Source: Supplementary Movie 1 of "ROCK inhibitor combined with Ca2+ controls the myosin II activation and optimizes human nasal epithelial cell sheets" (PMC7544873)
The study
The authors grow pieces of human nasal mucosa (inferior turbinate, from surgery patients) as explants in dishes, so that cells spread out from the tissue, and later make cell sheets for grafting. They test how a ROCK inhibitor (Y-27632) and the calcium level in the medium affect the cells and myosin light chain phosphorylation.

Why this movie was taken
To look closely at the leading edge of the outgrowing cells. The text links Movie 1 to normal keratinocyte culture medium (1.6 mM calcium) without Y-27632; a companion movie has 10 µM Y-27632 added. The file itself carries no treatment label; the serum is probably 10% fetal bovine serum, but this is not stated for the movie. Single panel, unstained, greyscale; no fluorescent marker. The methods state differential interference contrast time-lapse for 8 h on day 7 of explant culture. The printed clock runs from 00:00:00 to 08:00:00 (read as h:min:s) over 25 frames, so about 20 min apart if evenly spaced. No scale bar is given.

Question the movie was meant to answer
How do cells at the edge of the outgrowth move over 8 h in normal medium, and in which directions?

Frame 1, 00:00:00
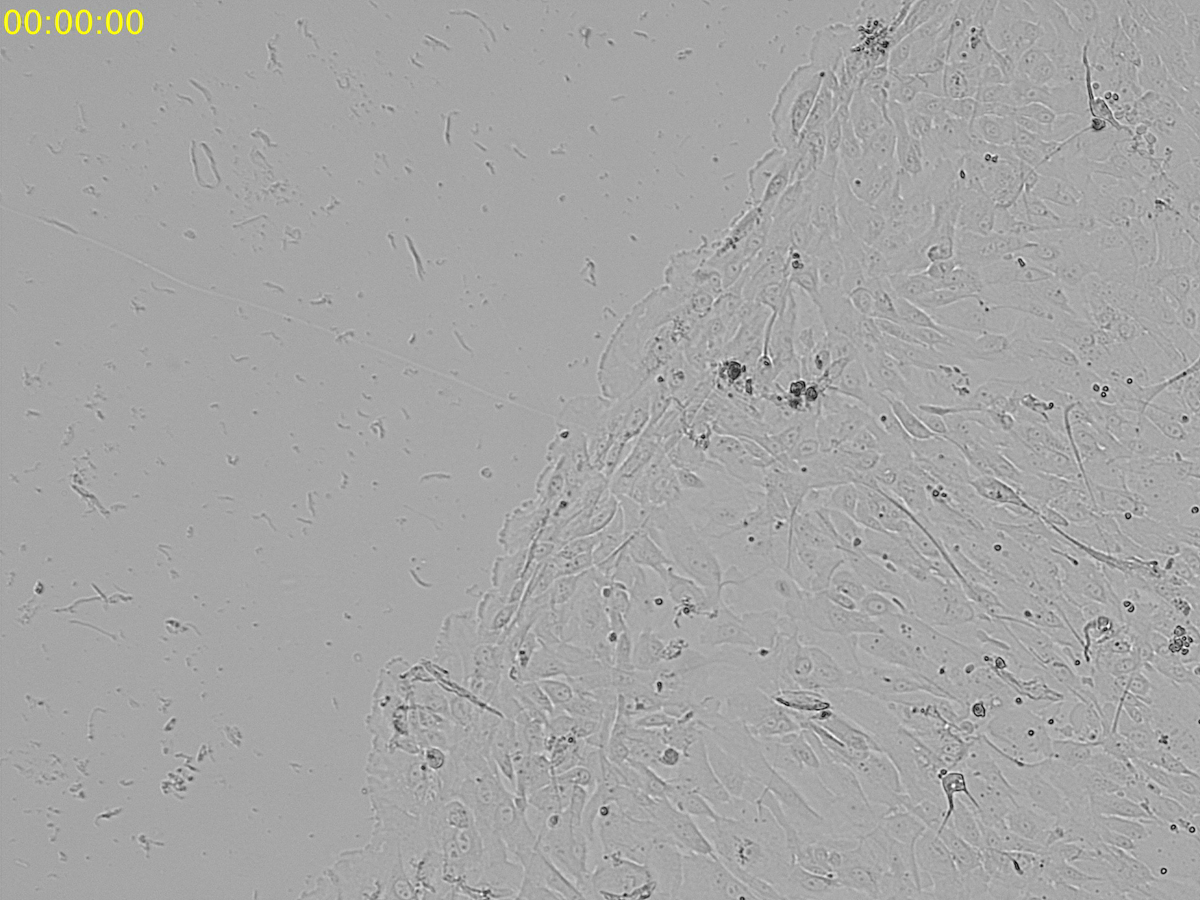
Epithelial cells from a piece of nasal mucosa are spreading over bare plastic as a continuous sheet, much as airway epithelium re-covers a wound. At such a front, cells normally push out lamellipodia by Rac-driven actin polymerisation and grip the substrate through integrins. ROCK raises myosin light chain phosphorylation, so actomyosin pulls up the cell rear and tensions the sheet. At 1.6 mM calcium, E-cadherin junctions should pass that tension between neighbours. With ROCK presumably uninhibited here, the movie asks whether edge cells advance straight out, slide along the margin or pull back.

On day 7 the sheet is still largely coherent, with no cells scattered ahead of it. Marginal cells extend thin, scalloped lamellae onto the free surface, so the front looks equipped to protrude. Just behind them, many cells lie narrow and parallel to the edge, which suggests tension or crowding along the margin, perhaps a contractile actomyosin belt, though actin is not labelled. Deeper cells are flatter and broader, and many are elongated roughly toward the front. A few dark, spindly cells with long processes may be fibroblasts or poorly attached epithelial cells; the dark round bodies are probably dead or shed cells. Direction and speed of movement cannot be read from one frame.

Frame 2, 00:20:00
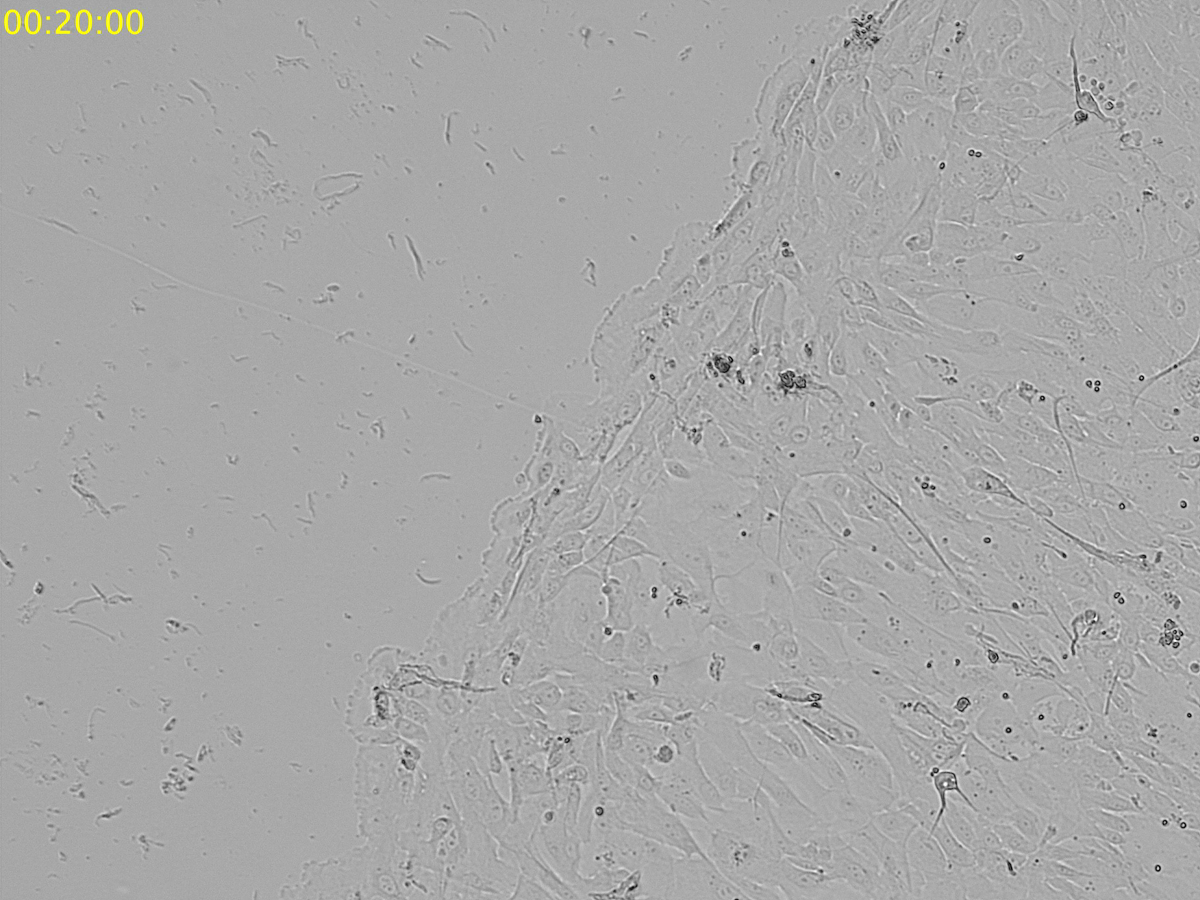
The epithelium is advancing outward as one connected sheet, roughly at right angles to its margin. In 20 min most of the front gains ground over bare plastic, in places by about a nucleus width or more, while most debris stuck to the dish stays put, so this is real migration. The advance is uneven: one broad lobe midway along the edge barely moves, while stretches on either side gain more.

Cells far behind the margin travel the same way, keeping their neighbours and carrying attached dead cells with them. Behind the upper front they move at least as far as the marginal cells, most of a nucleus length; behind the lower front they lag. Edge cells crawling on lamellipodia and pulling through cell-cell junctions could stretch the lower sheet, but this alone does not readily explain upper followers that keep full pace. They may crawl or push too; the frames cannot separate these. The narrow marginal cells move largely broadside, so their alignment does not show sliding along the edge. Such alignment would suit tension along the margin, but myosin activity is not visible here.

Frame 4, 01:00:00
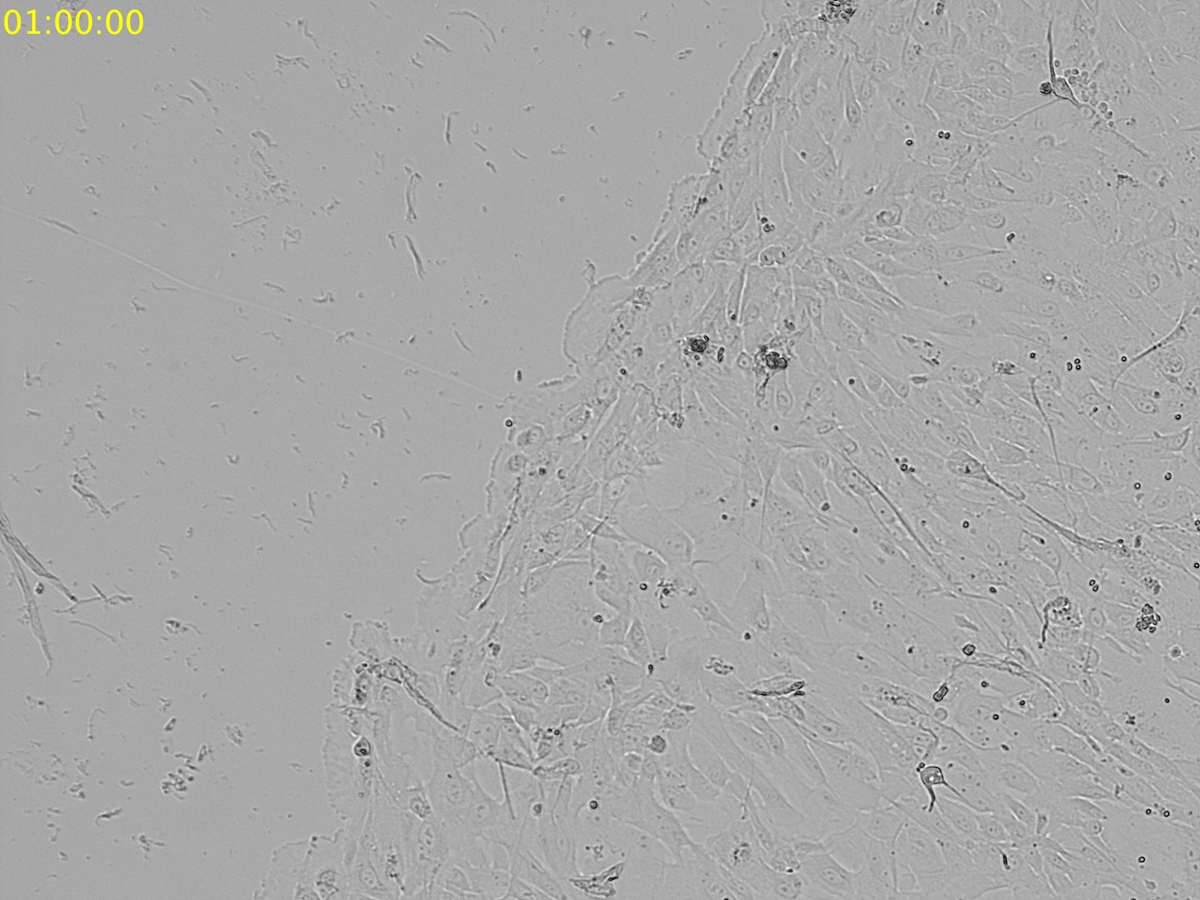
The sheet keeps advancing at right angles to its margin, and the epithelium now travels almost as a unit. Over 40 min the broad lobe that had nearly stalled moves outward by about a nucleus length, so that stall was a pause rather than a fixed block. The uppermost front gains slightly more. Dead cells riding on the sheet far behind the lobe shift about as far as the lobe, in the same direction, although followers behind the lower front lag. Such deep co-movement means marginal cells are probably not the sole engine. Junctions may carry tension many cells back, while followers crawl with hidden lamellipodia or are pushed by crowding; outlines alone cannot tell.

A follower a few cells behind the upper front divides as it is carried along: it rounds at 00:40, and by 01:00 it holds two separated dark bars, presumably the parting chromosomes. Division and advance can therefore run together here.

Spindly cells keep their long rear processes, showing no clear tail retraction. The narrow marginal cells still move broadside with their neighbours, with no sustained sliding or pulling back, and none breaks away.

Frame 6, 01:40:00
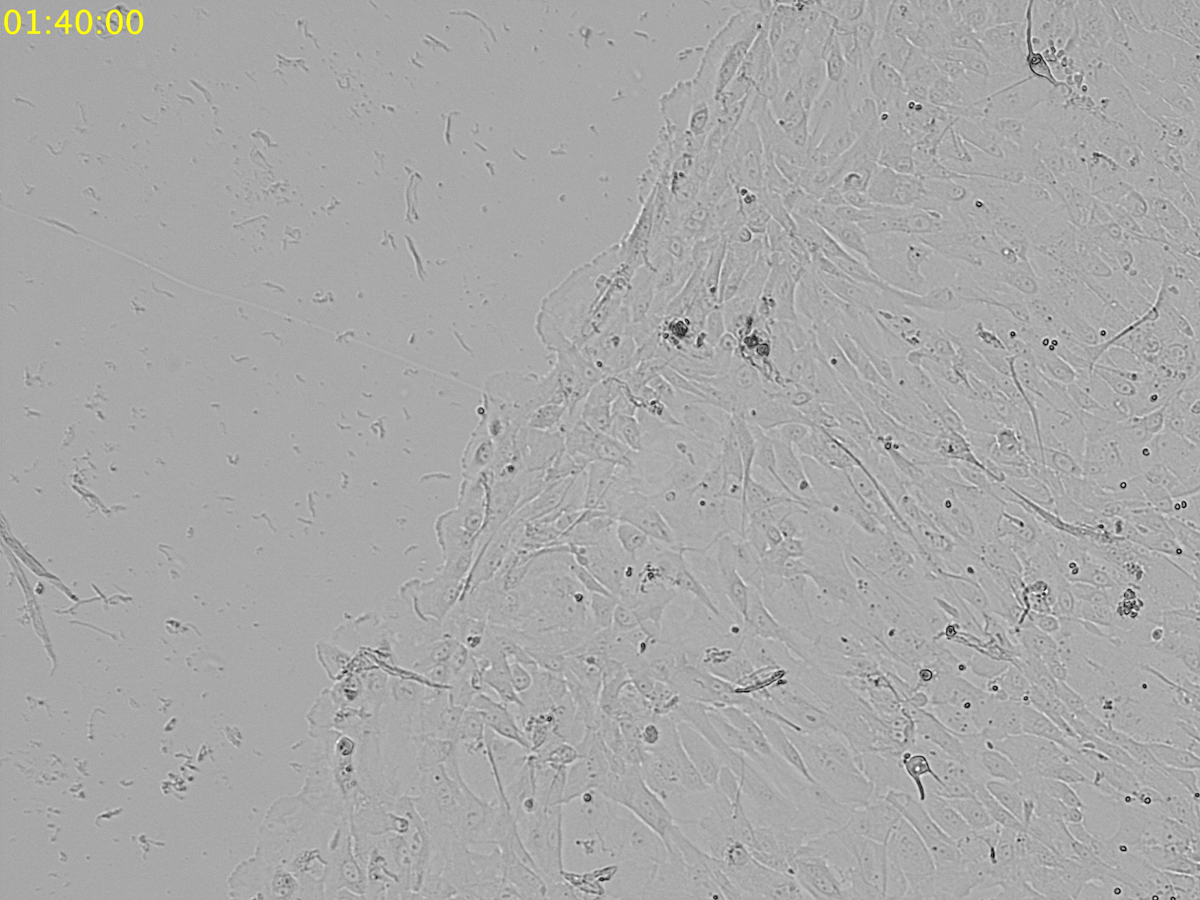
The epithelium keeps advancing outward as one sheet, and a second follower goes through mitosis while it moves. Well behind the front, a flat cell rounds up sharply by 01:20; by 01:40 two dark bars lie apart inside it, as expected for chromosomes separating in anaphase, while its neighbours stay packed around it. Division adds a cell to the sheet, but cannot explain this much advance in 40 min. The cell that divided nearer the upper front begins to flatten again.

The upper front gains about a nucleus length or more, and a marginal cell below the broad lobe extends a fan-like lamella into a notch. The lower front gains less. Deeper cells toward the explant, judged by dead cells riding on them, move almost twice as far as the followers just behind that slow stretch. A pull from those followers alone would not produce this, so deep cells are probably crawling themselves or being pushed, or being drawn along by the faster upper sheet. Marginal cells still do not retract or scatter.

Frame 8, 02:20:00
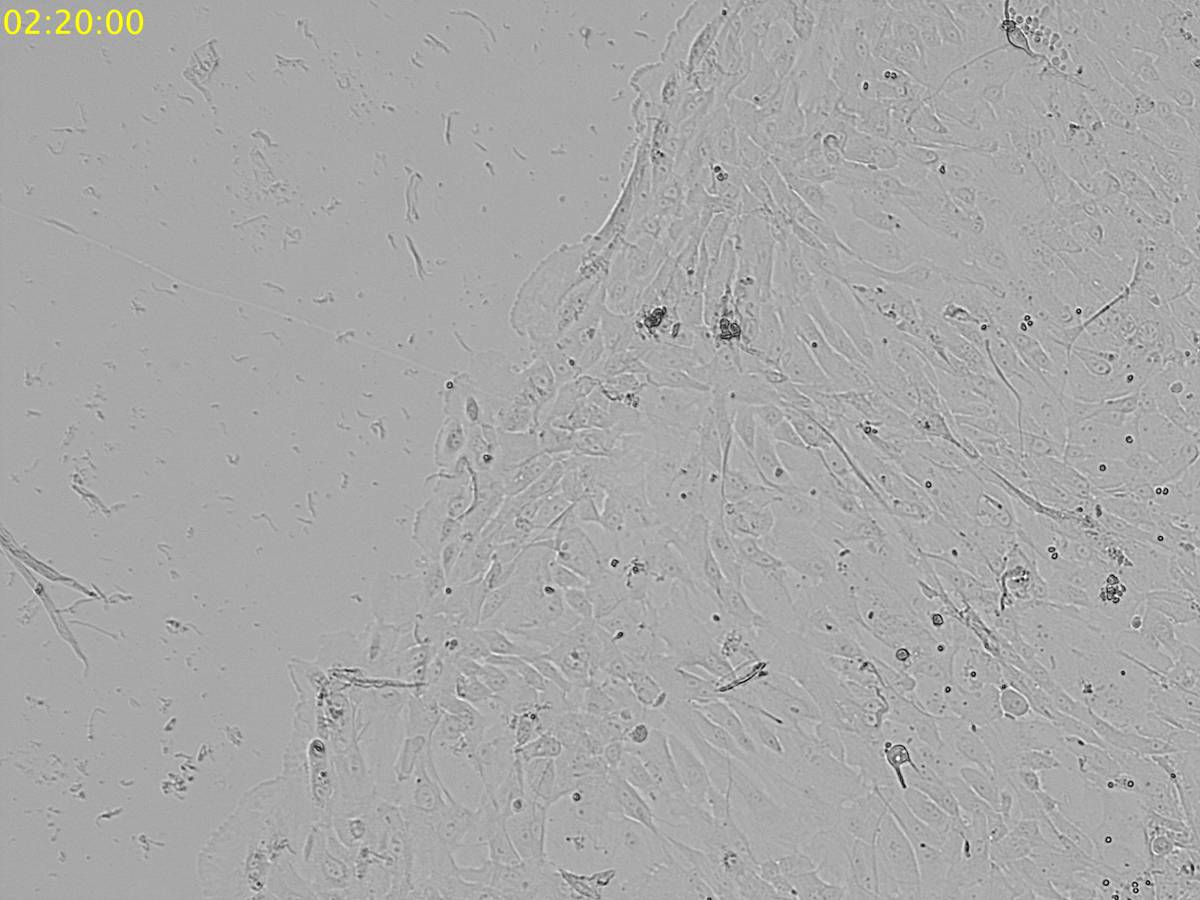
The epithelium keeps advancing outward as one sheet, but the lower front now stretches the cells behind it. Its marginal cells push a broad, thin lamella one to two nucleus lengths over bare plastic, and their bodies follow, already veering partly along the margin. Followers well behind move much less, so the tissue between must thin or rearrange, as expected if edge traction is only partly passed back through junctions. Deeper cells toward the explant travel farther than these followers, so they are probably moving under their own traction or being pushed.

Marginal cells at the notch below the broad lobe fill it with lamella. In the upper front, a smooth, concave stretch with almost no lamella advances between protruding neighbours; an actomyosin arc is plausible there.

The rounded follower completes division: by 02:00 two flat cells lie side by side in its place, separated by a distinct border, and both keep moving with their neighbours. Another deep cell has rounded up by 02:20, its outline sharp, probably entering mitosis.

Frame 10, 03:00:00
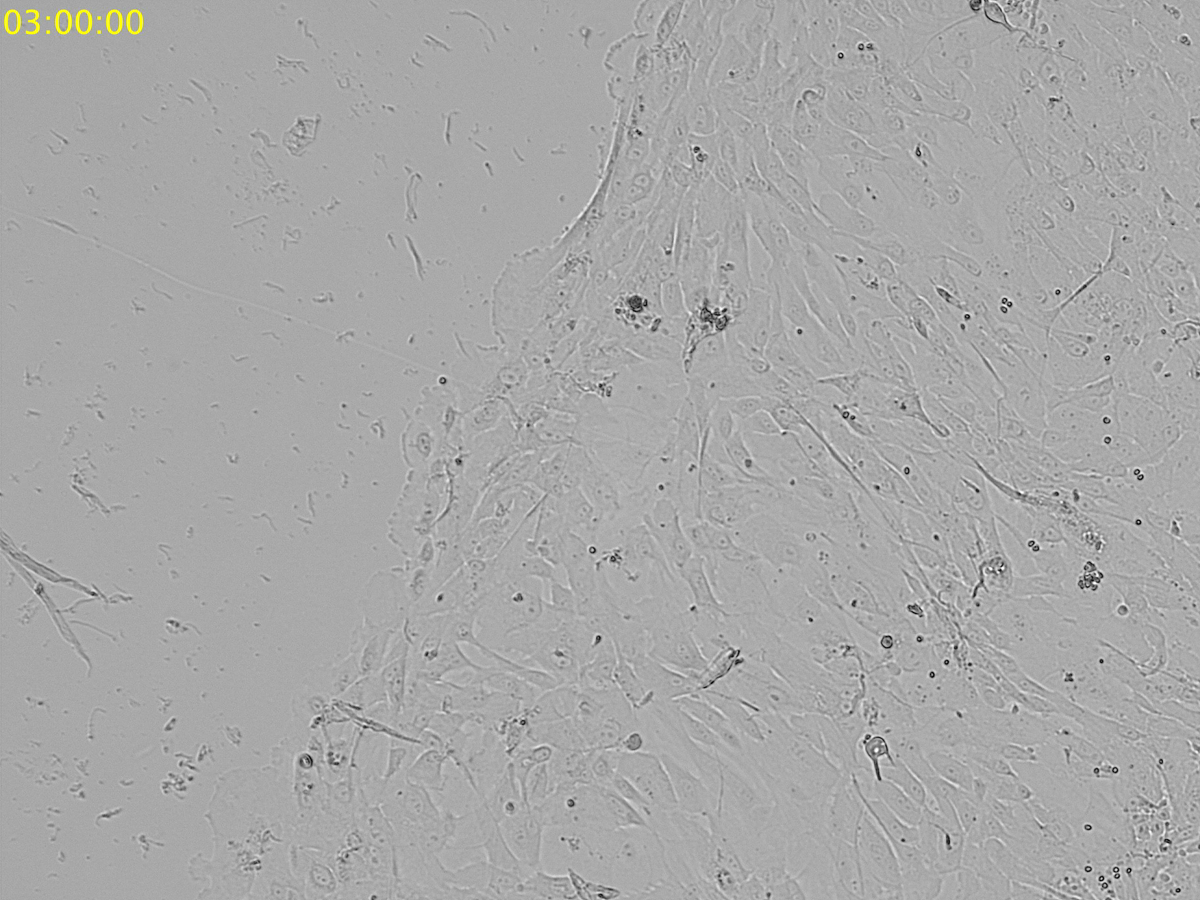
The epithelium keeps advancing as one sheet, but its fastest stretch changes. The lower front, which had just sprinted, nearly stalls at its tip and instead fills in its upper shoulder with lamella, while the once-stalled broad lobe moves out by about a nucleus length. Marginal cells thus seem to take turns in bursts of protrusion, probably as new adhesions form and bodies catch up.

The smooth concave stretch keeps pace with its protruding neighbours and stays curved. A tensed actomyosin arc anchored between them would fit, with cells behind helping carry it forward; a purse string closing the concavity would flatten it.

Near the lower front, marginal cells and attached debris now shift more along the margin than outward, toward the recently fast stretch, whereas upper and deep cells still move mainly outward. Edge cells here have turned from advance to sliding, perhaps pulled through junctions.

The rounded deep cell is dividing: at 02:40 two dark bars sit near its opposite ends, as in late anaphase, and by 03:00 it has flattened back among its neighbours.

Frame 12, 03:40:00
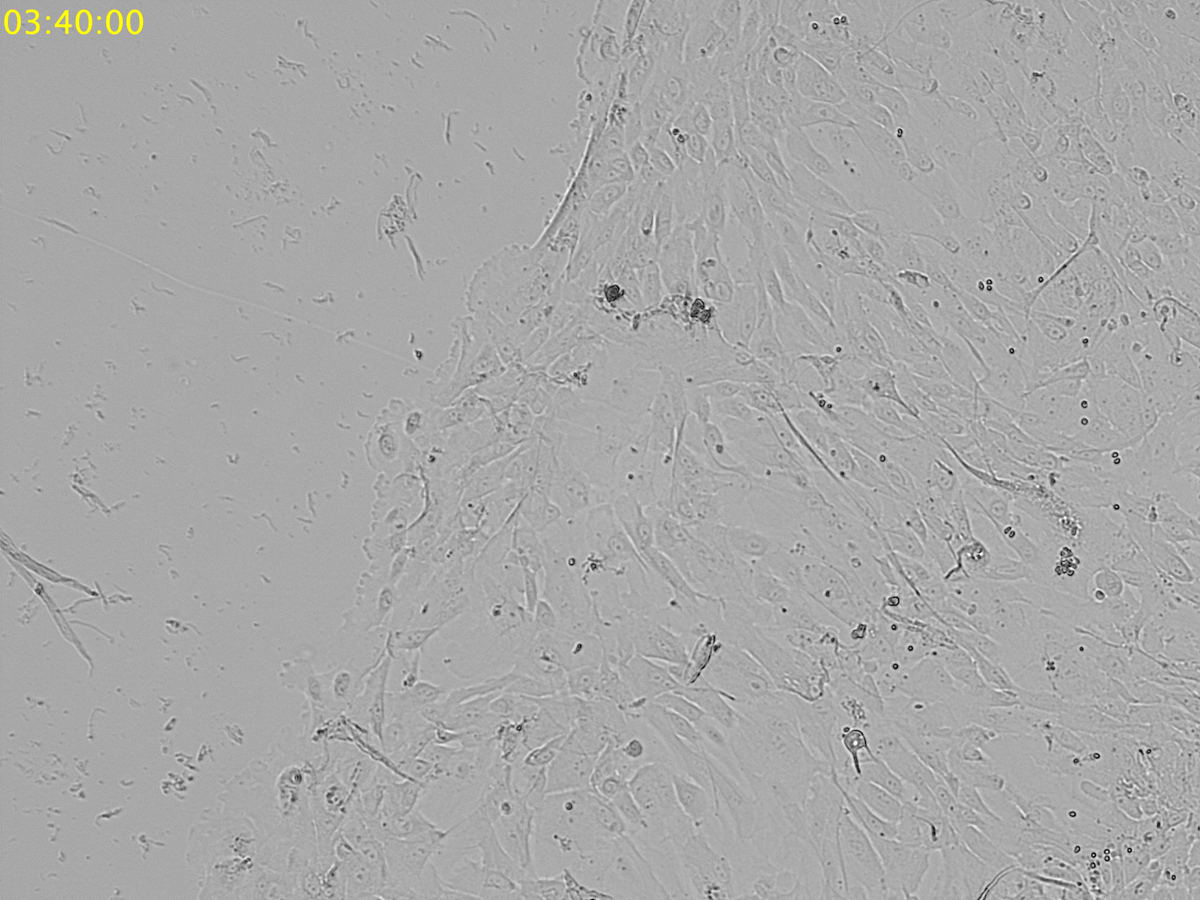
The epithelium keeps advancing outward as one sheet, and the lead shifts again. The once-stalled broad lobe gains a little over a nucleus length, its marginal nuclei moving as far as their lamella, so whole cells are translocating rather than just spreading. The upper front gains about as much. The shoulder of the lower front extends a scalloped lamella, with nuclei close behind, while the lower tip creeps.

The smooth stretch in the upper front advances and now looks less curved. That weakens my earlier argument against purse-string shortening, although faster followers, or neighbours spreading past its ends, could also straighten it.

Behind the lower front, some followers barely move, while cells deeper toward the explant travel about a nucleus length outward. Marginal cells of the lower front now slide mostly along the edge, several times farther than they advance, and debris lying across them rotates, suggesting shear between cells at unequal speeds. Junctions seem to hold, since no gap opens and no cell escapes. One deep cell, already swelling to an oval at 03:20, is round by 03:40, probably entering mitosis.

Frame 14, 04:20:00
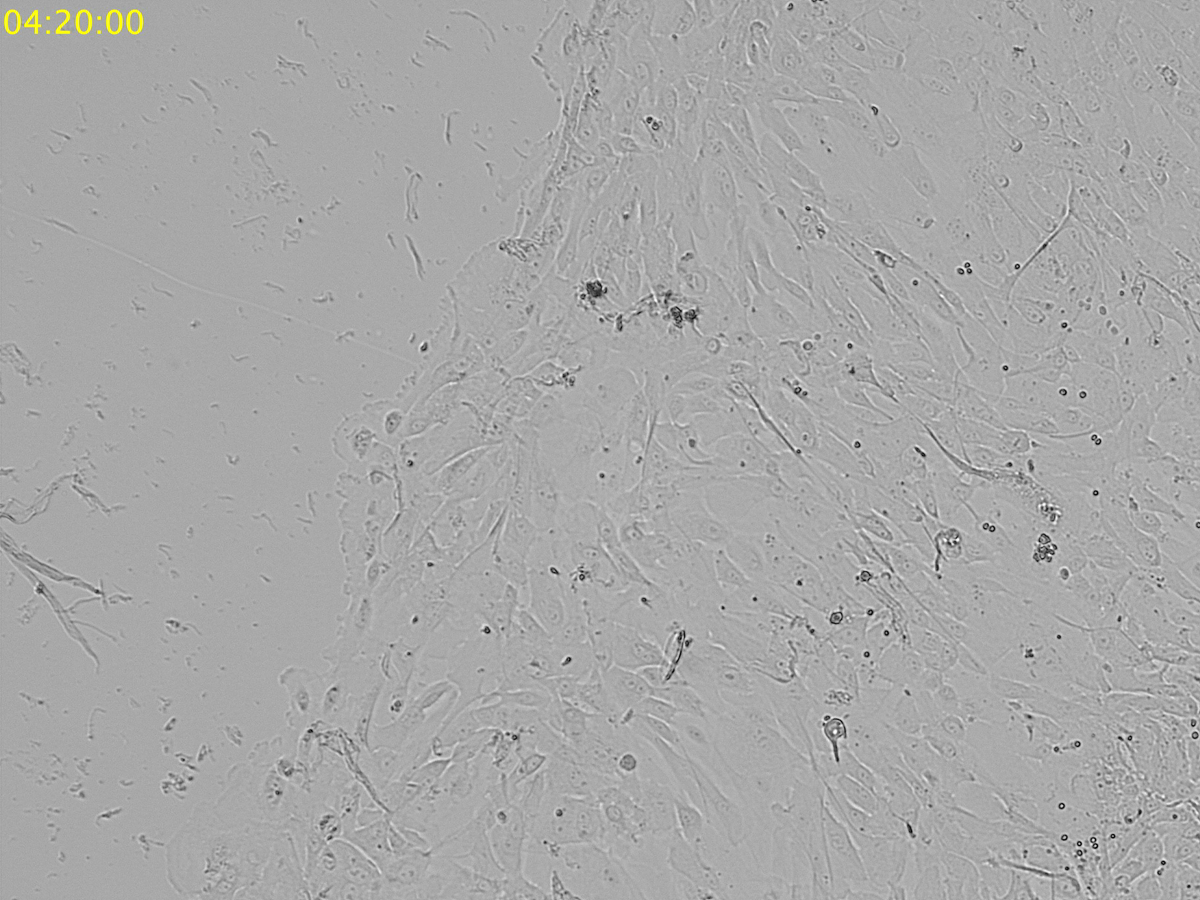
The upper front now switches from a smooth, tensed-looking edge to active protrusion. At 04:00 the upper half of its concave stretch already sprouts a narrow scalloped lamella while the lower half stays clean; by 04:20 lamellae reach one to two nucleus lengths over bare plastic, leaving the old border as a broken dark line behind them. If that border is an actomyosin arc, local Rac-driven actin assembly has probably overtaken it, with or without myosin relaxing first. This makes spreading a likelier cause of the earlier straightening than purse-string shortening.

Elsewhere, the broad lobe gains about a nucleus length with its marginal nuclei close behind, while the shoulder of the lower front almost stops and the lower tip resumes spreading. Marginal cells of the lower front still drift more along the edge than outward. Deep cells travel outward by about a nucleus length, although some followers nearer the front lag, so depth alone does not set speed.

The rounded deep cell has divided: by 04:00 two unequal-looking cells with a border between them occupy its place. The sheet stays continuous.

